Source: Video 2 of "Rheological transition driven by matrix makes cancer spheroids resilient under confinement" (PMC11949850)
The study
The authors grow multicellular spheroids from ovarian cancer cells in suspension and push them through a constricting microfluidic channel, meant to mimic tight spaces in the peritoneal cavity, to compare the mechanics of two forms: moruloids (no lumen, harvested at 24-48 h) and blastuloids (compacted surface, internal lumen, outer matrix coat, harvested after 7 days).

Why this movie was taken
It is the example for an untreated blastuloid of the human line OVCAR-3; a companion movie shows a moruloid. Single panel, greyscale transmitted light, no fluorescent marker. The PDMS channel has a narrow straight segment between two wider regions; the spheroid starts on the left. Fluid is drawn by a pump at 1,000 µl/h. The methods give high-speed recording at 1,000 frames per second, a 10x lens for the single-channel design and 1 pixel = 1 µm; whether the file keeps every recorded frame is not stated. No clock or scale bar is visible in the supplied frames.

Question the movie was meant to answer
How does a lumen-containing spheroid behave, in shape and integrity, when flow carries it through a constriction?

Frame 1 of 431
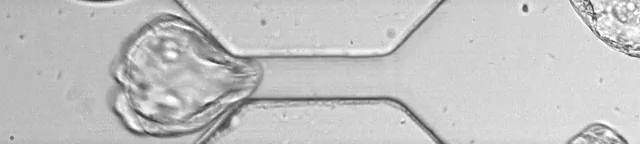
This blastuloid is a hollow ball of OVCAR-3 cells, probably a thin cell layer held together by cell-cell junctions around a fluid-filled lumen. In earlier work, OVCAR-3 blastuloids carried a basement membrane-like coat with collagen IV and laminin on the outer surface (PMC8358442). In ovarian cancer, such clusters can drift in peritoneal fluid and seed distant surfaces. Here, suction drives one into a gap about a third of its width. On the timescale of milliseconds to seconds, the cells cannot crawl or remodel gene expression, so the test is largely passive mechanics: whether the wall bends and stretches, lumen fluid shifts or leaks, junctions and coat hold, and shape returns afterwards.

The blastuloid is already loaded when the movie begins. Its leading end is drawn into a blunt nose just inside the throat, while the bulk, roughly 130 µm across against a throat of about 43 µm, is braced on the funnel walls. Long creases converge on the nose, as expected if a flexible shell is being gathered inward. The trailing surface is lobed, but this frame is smeared, so it cannot show whether the lobes are outgrowths or buckled wall. The paler, enclosed interior fits a lumen, though transmitted light cannot prove it. No cells are visibly shed. The rounded clusters beyond the exit may have passed earlier, but their history is not shown.

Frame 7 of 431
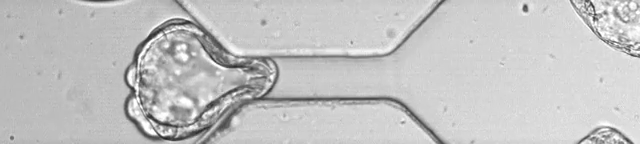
The blastuloid is feeding into the throat by steady, small advances rather than a sudden slip. Its nose moves roughly 16 µm further in, at about 2.5 µm per frame, while the rear follows by about 12 µm, so the body lengthens slightly as its front narrows into a neck. The wall bends concave over the funnel corners and looks thicker along the neck, with lengthwise folds at the tip. This suggests that the cell layer is gathered and compressed around its circumference while being drawn forward. The paler interior tapers into the neck, so lumen fluid is probably being redistributed forward, while the larger internal clumps stay in the bulk.

The rear wall is a smooth, continuous arc, and the lobes are two rounded domes outside it. They could be bulging cells or fluid-filled blisters under the coat. They barely change, so they do not look like a response to this squeeze. No cells detach and no breach is visible.

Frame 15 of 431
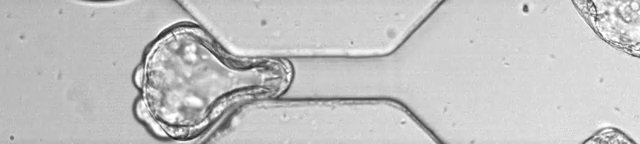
The blastuloid keeps creeping into the throat, but its advance is slowing. The nose gains about 15 µm, at 1.9 instead of 2.5 µm per frame, while the rear follows by only about half that, so the body is still lengthening. Such slowing would fit a viscoelastic wall resisting as more of its circumference is gathered at the entrance, perhaps with friction along the channel sides, though changing suction could do the same.

The neck has become a longer tube with a pale core between two thick walls, and the bulk behind it narrows slightly. The projected area of the whole body hardly changes, so the lumen fluid is more likely moving forward within an intact shell than leaking out. The internal clumps move forward with the bulk, slightly more than the rear wall, as expected if the whole interior is being drawn toward the neck.

The rear wall stays continuous, and its two outer domes ride along almost unchanged. This squeeze is not visibly inflating or detaching them. No cells are shed.

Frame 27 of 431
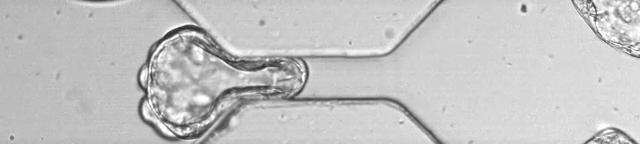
The blastuloid is still being drawn into the throat, but its creep keeps slowing. The nose gains roughly 16 µm, at about 1.3 µm per frame instead of 1.9, with no jump or stall. This resembles aspiration of other cell spheroids into narrow channels, where quick elastic entry gives way to slow viscous creep (PMC10045894). Here, growing wall contact or a changing pressure drop could also slow it.

The rear follows by a little under half as much, so the body lengthens while its bulk narrows by about 4 µm. The shell is feeding material into the neck, whose two thick walls now run nearly parallel around a pale core. The uneven inner edge of the wall suggests gathered folds, and the open core suggests that the lumen has not collapsed there, with its fluid probably sharing the load.

The rear wall remains continuous and its domes protrude as before, with no cells visibly shed. Junctions and coat therefore appear to be holding.

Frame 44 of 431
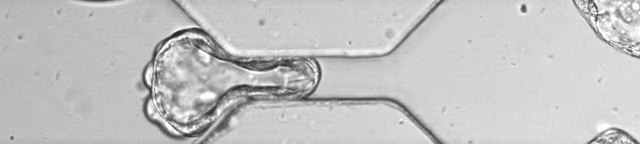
The blastuloid is still creeping into the throat, and the creep is slowing further. Its nose gains about 13 µm over this interval, at roughly half the earlier advance per frame, and the decline is smooth, with no stall or slip. That fits a viscous, poroelastic or frictional resistance growing as more wall lies against the channel, though a falling driving pressure remains possible.

The rear wall follows by about 5 µm and the bulk narrows by about 5 µm, so material is still passing from the reservoir behind the throat into the neck. The thickened fold inside the neck travels forward almost as far as the nose. This suggests that the wall already inside is mostly carried along as a unit, while gathering and bending continue at the funnel corners.

The pale core persists in the neck and the projected area of the body is unchanged, arguing against lumen collapse or major fluid loss so far. The rear contour and its two domes are essentially unchanged, and no cells are seen leaving.

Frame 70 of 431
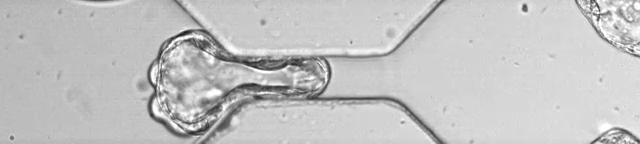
The blastuloid keeps creeping in, and the creep is still slowing. Its nose gains about 9 µm, roughly half the earlier advance per frame, and within the interval the speed falls again, from about 0.4 to under 0.3 µm per frame. That is what a viscoelastic wall would do while its quick elastic stretch is being used up and further entry comes to depend on viscous rearrangement, wall friction or slow movement of lumen fluid. These frames cannot separate those causes, or rule out a lower driving pressure.

The rear wall follows by about half as much as the nose and the bulk narrows by a few micrometres, so the neck is still being fed from behind. Small features beside the rear wall travel with it, while a bright clump deeper inside gains slightly on it. The bulk therefore appears to be drawn forward with little internal mixing.

The neck's pale core stays open, the rear domes keep their height, and no cells are seen leaving. The shell shows no visible breach under this sustained load.

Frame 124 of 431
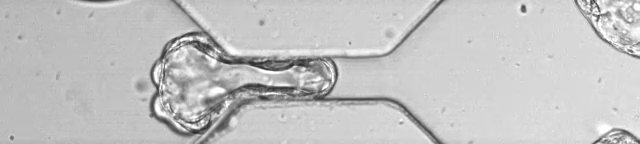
The blastuloid's creep is levelling off at a low rate. Its nose gains only about 8 µm, at roughly two fifths of the earlier advance per frame, and the speed falls from about 0.19 µm per frame at first to 0.12 near the end, losing less each time. The quick elastic part of the entry is therefore mostly spent, and elastic tension in the cell layer and coat, plus wall friction, now takes up most of the suction. Whether the shell stops there or keeps flowing slowly cannot be told yet, and a falling pressure drop could look the same.

The rear wall follows by about half as much and carries the nearby internal clumps with it, so very little new material is entering the neck. The gathered wall at the funnel shoulder stays thick, making it a plausible site of resistance. Features inside the neck now keep a fixed distance from the nose, so the part already inside rides as one piece.

The neck's pale core remains open, the rear domes persist, and no cells detach. The shell is holding its load without visible rupture.

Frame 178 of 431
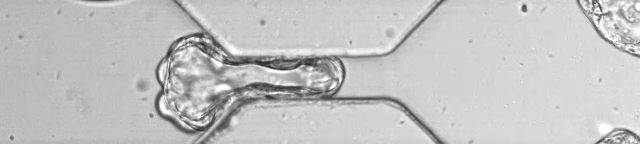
The blastuloid has settled into steady, slow creep. Its nose gains about 7 µm at close to 0.13 µm per frame throughout, nearly as much as over the previous, equally long interval, and the slowing has ended. The shell is still yielding under the suction, as expected if viscous rearrangement or slow sliding along the channel relaxes tension in the wall. Elastic tension alone would have stopped it. Other cell spheroids aspirated at constant pressure likewise keep flowing at a steady rate without a plateau (PMC10045894), although the pressure here is not known to be constant.

The rear wall follows by roughly 5 µm and the nearby internal clumps move with it, so the body still lengthens, but a larger share of the motion is now whole-body translation. A dark crease inside the bulk becomes clearer near one funnel shoulder, probably wall being gathered as it approaches the throat.

The neck's core stays open and both domes persist. The small speck beside the lower dome stays fixed as the shell draws away from it, so it is not a cell being shed.

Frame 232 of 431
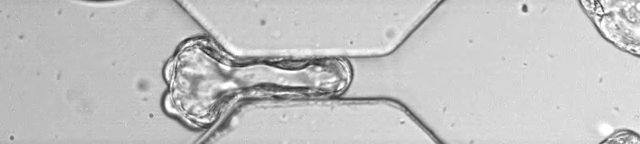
The blastuloid is passing its slowest point and its rear is following more closely. The nose gains about 7-8 µm, slightly more than in the last interval, and its speed rises from about 0.12 to 0.15 µm per frame in the second half. The rear wall gains roughly 5 µm, also more in the second half. The body still lengthens by about 2-3 µm, but most of the motion is whole-body sliding. As the bulk behind the throat shrinks by about 4 µm, less oversized wall remains to brace against the funnel, so resistance to entry may be starting to fall. A slight rise in suction could do the same.

Dark creases sharpen where the bulk narrows into the neck and begin to converge across the pale interior, fitting shell that must fold or thicken as its circumference is gathered. Internal clumps keep their places beside the rear wall, so they ride with it rather than streaming forward in lumen fluid.

The core within the neck keeps its width, both rear domes persist unchanged, and no cells detach. The shell still shows no visible breach.

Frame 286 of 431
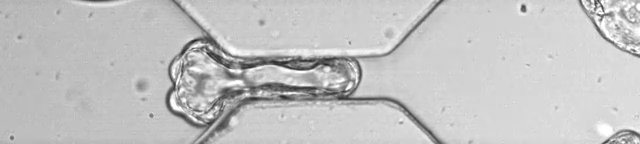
The blastuloid's entry is slowly quickening while its wall pinches the interior at the funnel mouth. The nose gains about 9-10 µm, at roughly 0.17 µm per frame against 0.14 before, and is now about 30 µm short of the exit. The rear gains about 6 µm, so the shell still lengthens. This gradual rise supports a falling resistance as the bulk narrows by another 6-7 µm, although rising suction remains possible.

The creases that converged on the mouth of the throat now join into a dark band across the pale interior, just inside the throat and about 118 µm behind the nose. The lumen, or at least the part in focus, narrows there to a waist, with a clear chamber in the neck ahead and a clump-filled chamber behind. Most likely the gathered cell layer is folding inward where its circumference is reduced fastest. Whether the two chambers are sealed from each other, or only joined outside the focal plane, cannot be seen.

The neck's core ahead of the waist keeps its width, the two domes persist, and no cells detach, so the junctions and coat appear to be holding under sustained load.

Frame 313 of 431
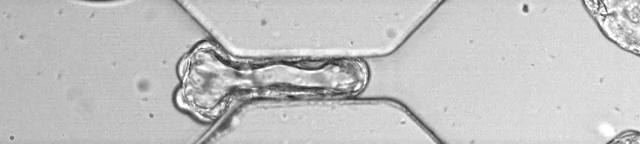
The blastuloid is now clearly speeding up. Its nose gains roughly 7 µm in half the time it took to gain about 9-10 µm before, with the fastest movement toward the end, even allowing for a small shift of the whole field. The rear gains about 5 µm, so sliding through the throat outweighs lengthening.

This continues the gradual quickening and again fits falling resistance. As the bulk behind the throat narrows by about 3 µm, less shell remains to be gathered and bent at the funnel shoulders, so the same suction could drive it faster. A rise in suction is still possible, because a plugged throat lets a fixed-rate pump build up pressure.

The dark band across the interior deepens and moves into the throat at the same pace as the nose, so it behaves as a fold fixed in the wall, and fluid is not visibly pushing past it. The internal clumps keep their arrangement and move with the rear wall. The core ahead of the band stays open, both domes persist, and no cells detach, so the wall appears to be holding as entry quickens.

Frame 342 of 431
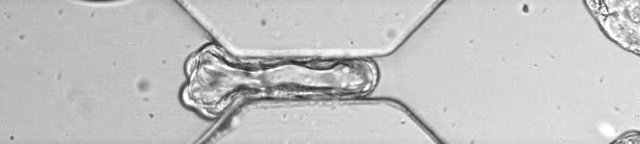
The blastuloid continues to enter and to quicken gently. Its nose gains about 9 µm, at 0.33 instead of 0.25 µm per frame, in steady steps without a slip, and is now about 13 µm from the exit. The rear gains about 6 µm, so the shell is still lengthening as it slides.

The folded wall inside the neck moves almost exactly as far as the nose. The deformation is therefore concentrated where the bulk tapers into the throat, not along the tube already inside. There, the bulk narrows by another 7 µm or so and the wall looks thicker beside the funnel shoulders, as expected if the cell layer is being gathered around its circumference. The shrinking oversized bulk fits falling resistance, though suction could also have risen.

The clumps keep their arrangement behind the pinched waist, the core ahead of it stays open, both domes persist and no cells detach, so there is no sign of a breach.

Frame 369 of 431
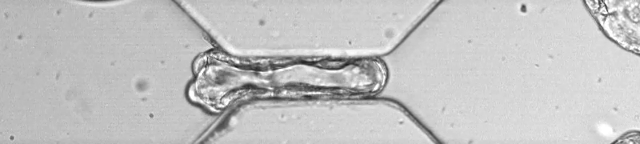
The blastuloid's entry is accelerating as the last oversized part of the shell collapses inward over the funnel shoulders. Its nose gains about 11 µm relative to the channel, faster per frame than before, and has essentially reached the exit. The rear gains roughly 8 µm, mostly in the second half.

The bulk narrows by about 10 µm, more than in recent intervals, so the shell is bracing less against the funnel. This strengthens the falling-resistance explanation, though rising suction is not excluded. One side of the wall straightens as it slides in, while the other still doubles into a thick fold at its shoulder, so the cell layer is probably gathering unevenly by folding as well as compressing.

A short dark spike appears where the shell withdraws from one funnel wall. It could be a strand of coat or a wall feature being uncovered, and it is not evidence of tearing. The domes draw closer together but persist, the core ahead of the pinched waist stays open, and no cells are seen leaving.

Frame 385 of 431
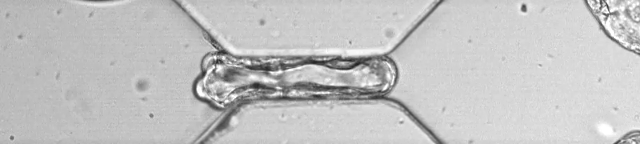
The blastuloid's leading end is now emerging from the throat while its remaining bulk slides in faster. The nose gains about 9 µm, a little more than half of it in the second half, and reaches about 8 µm beyond the exit. It stays rounded and no wider than the throat, so recoil has not yet begun; too little shell is free to show whether its shape recovers.

The rear gains about 7 µm, so whole-body sliding now accounts for most of the motion, with slight lengthening. The bulk narrows by about another 7 µm as one thick fold is drawn around its funnel shoulder. Less shell remains to be bent and gathered there, which again fits falling resistance, though greater suction could contribute.

The dark spike stays beside the funnel wall as the shell moves on, favouring a channel feature or residue over a pulled strand of coat. The core ahead of the pinched waist remains open, both domes persist, and no cells detach, so the shell shows no visible breach.

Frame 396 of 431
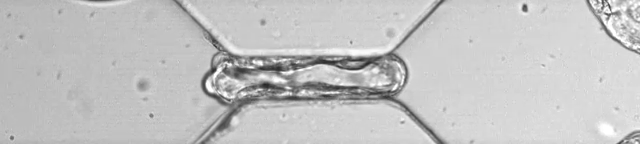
The blastuloid is now passing through mainly as a whole body. Its nose and rear each gain roughly 9 µm relative to the channel, faster per frame than before, so net lengthening has nearly stopped at about 207 µm. The bulk narrows by about 9 µm to roughly 1.3 times throat width, leaving little shell to gather at the entrance. This further supports falling resistance as the cause of the acceleration, though the driving pressure is not visible.

The last thick fold slides around one funnel shoulder, while the rear wall stays continuous and bows around a narrowing interior. The nose now protrudes about 16 µm beyond the exit, yet remains a smooth cap about as wide as the throat. Elastic recoil is therefore not yet evident, probably because the wall behind is still confined.

The dark waist still divides the interior near mid-length. The chamber ahead stays pale and open, while the one behind is narrow and lined with folds. Both domes remain attached as one nears the entrance corner, and no cells detach. The shell still shows no visible breach.

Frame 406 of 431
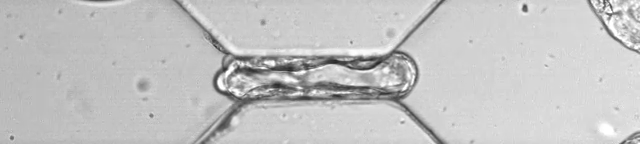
The blastuloid has almost completed its entry and is sliding as a nearly fixed-length plug. The rear gains roughly 11-12 µm and the nose about 10 µm, both faster per frame than before, so net lengthening has ended. The rear body is now close to throat width, and the last fold straightens as it rounds the funnel shoulder. With little shell left to gather, resistance probably comes mainly from wall friction and fluid drag, although suction could also have changed.

The nose extends nearly 27 µm beyond the exit, and its cap now looks a few micrometres wider than the throat. This may be the first elastic recoil as confinement is released, but it is near the limit of measurement.

One rear dome is pressed against the entrance corner and looks smaller, while the other stays round. It could be compressed or partly hidden; no detachment is visible. The rear wall remains continuous and the pale core ahead of the waist stays open, with no visible breach.

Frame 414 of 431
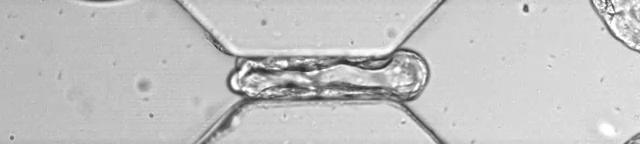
The blastuloid has started to shorten as its front is released, the first hint of shape recovery. The nose gains about 10 µm and the rear about 12 µm, again faster per frame, so the shell loses roughly 2 µm in length. The nose now extends about 37 µm beyond the exit, and its cap bulges to about 55 µm, well beyond throat width. That makes the tentative recoil more convincing: tension stored in the cell layer and coat, with lumen fluid moving into the freed cap, would widen it, though pressure from the confined rear could also inflate it.

The rear body is now within the throat mouth, so wall friction and drag probably dominate what resistance remains. The dome against the entrance corner flattens along the channel wall but stays visible, favouring compression over detachment, while the other stays round. The folded wall and the pale chamber ahead of the waist persist, and no breach or shed cells are visible.

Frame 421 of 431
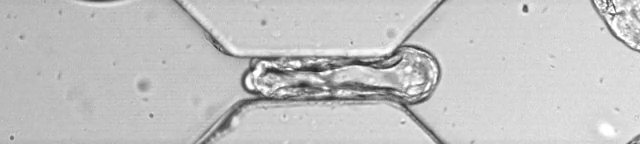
The blastuloid is shortening and re-rounding at its front while its rear is still confined. The rear gains about 15 µm and the nose about 11 µm, both faster per frame than before, so the shell loses roughly 3-4 µm in length. The nose now extends about 48 µm beyond the exit, and its cap has widened by about 7 µm to clearly exceed the throat.

This steady widening strengthens the case for recoil: gathered cell layer and coat can unfold once free of the channel, while lumen fluid in the front chamber can spread sideways into the cap. The wall now bends outward around the exit corners, with a thick fold still inside one of them. Pressure from the confined rear could also inflate the cap, so full elastic recovery is not yet shown.

The rear wall looks slightly more crumpled around its clumps, as expected if the rear is pushed toward the front. Both domes stay attached, the pale chamber ahead of the waist remains open, and no breach or shed cells are visible.

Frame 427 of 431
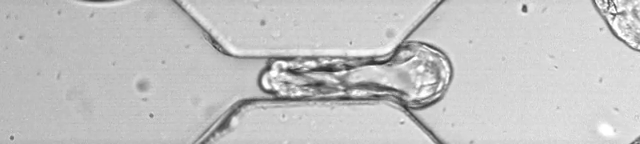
The blastuloid is expanding its freed front, shortening and re-rounding as it leaves. The rear gains about 17 µm and the nose about 13 µm, both faster per frame than before, so the shell loses roughly another 4 µm in length. Its cap, now about 61 µm beyond the exit, widens by some 8 µm to about 1.6 times throat width.

The rear wall crumples and hooks inward, and the chamber behind the waist is packed with folds and clumps while the front stays pale and open. The distance from nose to waist and from waist to rear shrink by similar small amounts, so the whole shell shortens, not just its rear. The cap therefore probably widens mainly as its own cell layer, coat and lumen fluid spread sideways on leaving the throat. Some fluid could also be pressed forward from the rear, but none is seen crossing the waist.

The round dome keeps its shape, and the flattened one stays pressed to the channel wall. No cells detach and no breach is visible.

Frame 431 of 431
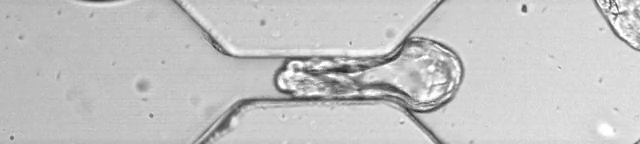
The blastuloid is being expelled faster as its front re-rounds, but the movie ends with about three fifths of its length still in the throat. The rear gains about 17 µm and the nose about 11 µm in fewer frames than similar gains took before, so the shell shortens by roughly another 6 µm, to about 190 µm. The cap, now about 72 µm past the exit, widens by some 7 µm to about 77 µm, still well short of the loaded bulk's 130 µm. Unfolding of the stretched cell layer and coat, with the front chamber's fluid spreading sideways, probably drives this, helped by pressure from behind.

The rear stays packed with folds and clumps, both domes remain attached, and no cells detach. Across the movie, slow entry gives way to accelerating passage, consistent with resistance concentrated where wall is gathered at the entrance, although rising suction behind a plugged throat would act the same way. The shell survives without visible rupture, though small leaks, cell damage and full shape recovery cannot be judged here.

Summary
The blastuloid behaves as a soft shell around a pale, probably fluid-filled lumen. Its cell layer, junctions and probably its matrix coat carry tension. At frame 1 it is already wedged in the funnel, about 130 µm wide against a throat of about 43 µm. Its nose enters at about 2.5 µm per frame, slows to about 0.12 by frame 124, stays near that to about frame 205, then quickens gradually to 0.17 by frame 286 and to nearly 3 at the end. The body lengthens from roughly 150 to 207 µm by frame 396. Wall already inside the throat rides as one piece; the deformation is concentrated at the funnel shoulders, where the wall folds and, by frame 286, pinches the interior into two chambers. Passage accelerates as the oversized bulk shrinks, probably because less wall remains to be gathered. The nose emerges near frame 385, and by frame 414 the front is widening and the body shortening. The sequence spans about 0.43 s if every frame recorded at 1,000 per second was kept; otherwise real durations are unknown.

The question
Partly answered. The blastuloid deforms greatly without visible rupture: it becomes a dumbbell (frame 70), then nearly a throat-width plug (frames 396-406), and its freed front rounds up to about 77 µm (frame 431). No cells are seen leaving, although a residue of unknown origin lies on the funnel wall it uncovers. Recovery is only begun, because about three fifths of its length is still confined when the movie ends. In the companion OVCAR-3 moruloid movie, the freed end also widens but stays long and tapered, with most of the body out at the last frame; it leaves much faster, so the two cannot be compared directly. The projected area of the blastuloid falls by about 30% from frame 2 to frame 414. It may thicken in depth or lose lumen fluid, and this view cannot tell which. Blastuloids are known to expel lumen fluid when they collapse on their own (PMC12590526). Transmitted light cannot exclude small leaks, broken junctions or dying cells, and one spheroid cannot show that the lumen causes this behaviour.

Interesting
First, the wall gathers into discrete, uneven folds instead of thickening evenly, and converging creases join into a dark band across the lumen (frames 232-286). The band then stays 117-118 µm behind the nose until about frame 385, with a pale chamber ahead and a folded, clump-filled one behind. A stiffer coat or cell layer buckling over a softer partner could cause this, but that is a guess. The band might trap fluid in the front chamber and cushion it. Membrane and matrix labels, with fluorescent dextran in the lumen and fast volumetric imaging, would show whether the chambers connect.

Second, a cluster downstream of the exit drifts in near proportion to the blastuloid's own advance, at about a tenth of its speed, and almost stops when it almost stops. The blastuloid therefore probably plugs the throat with little flow leaking past. A fixed-rate pump would then build suction behind the plug, so rising pressure is a real rival to falling wall resistance for the late acceleration. A pressure sensor at the outlet would separate them.

Third, two rounded domes on the rear wall persist through the passage, one flattening against the channel from about frame 406. They could be protruding cells or blisters under the coat, and perhaps sites of later shedding. Their persistence is fairly clear, but their identity is not. Nuclear, membrane and matrix labels, with follow-up after passage, would distinguish these.

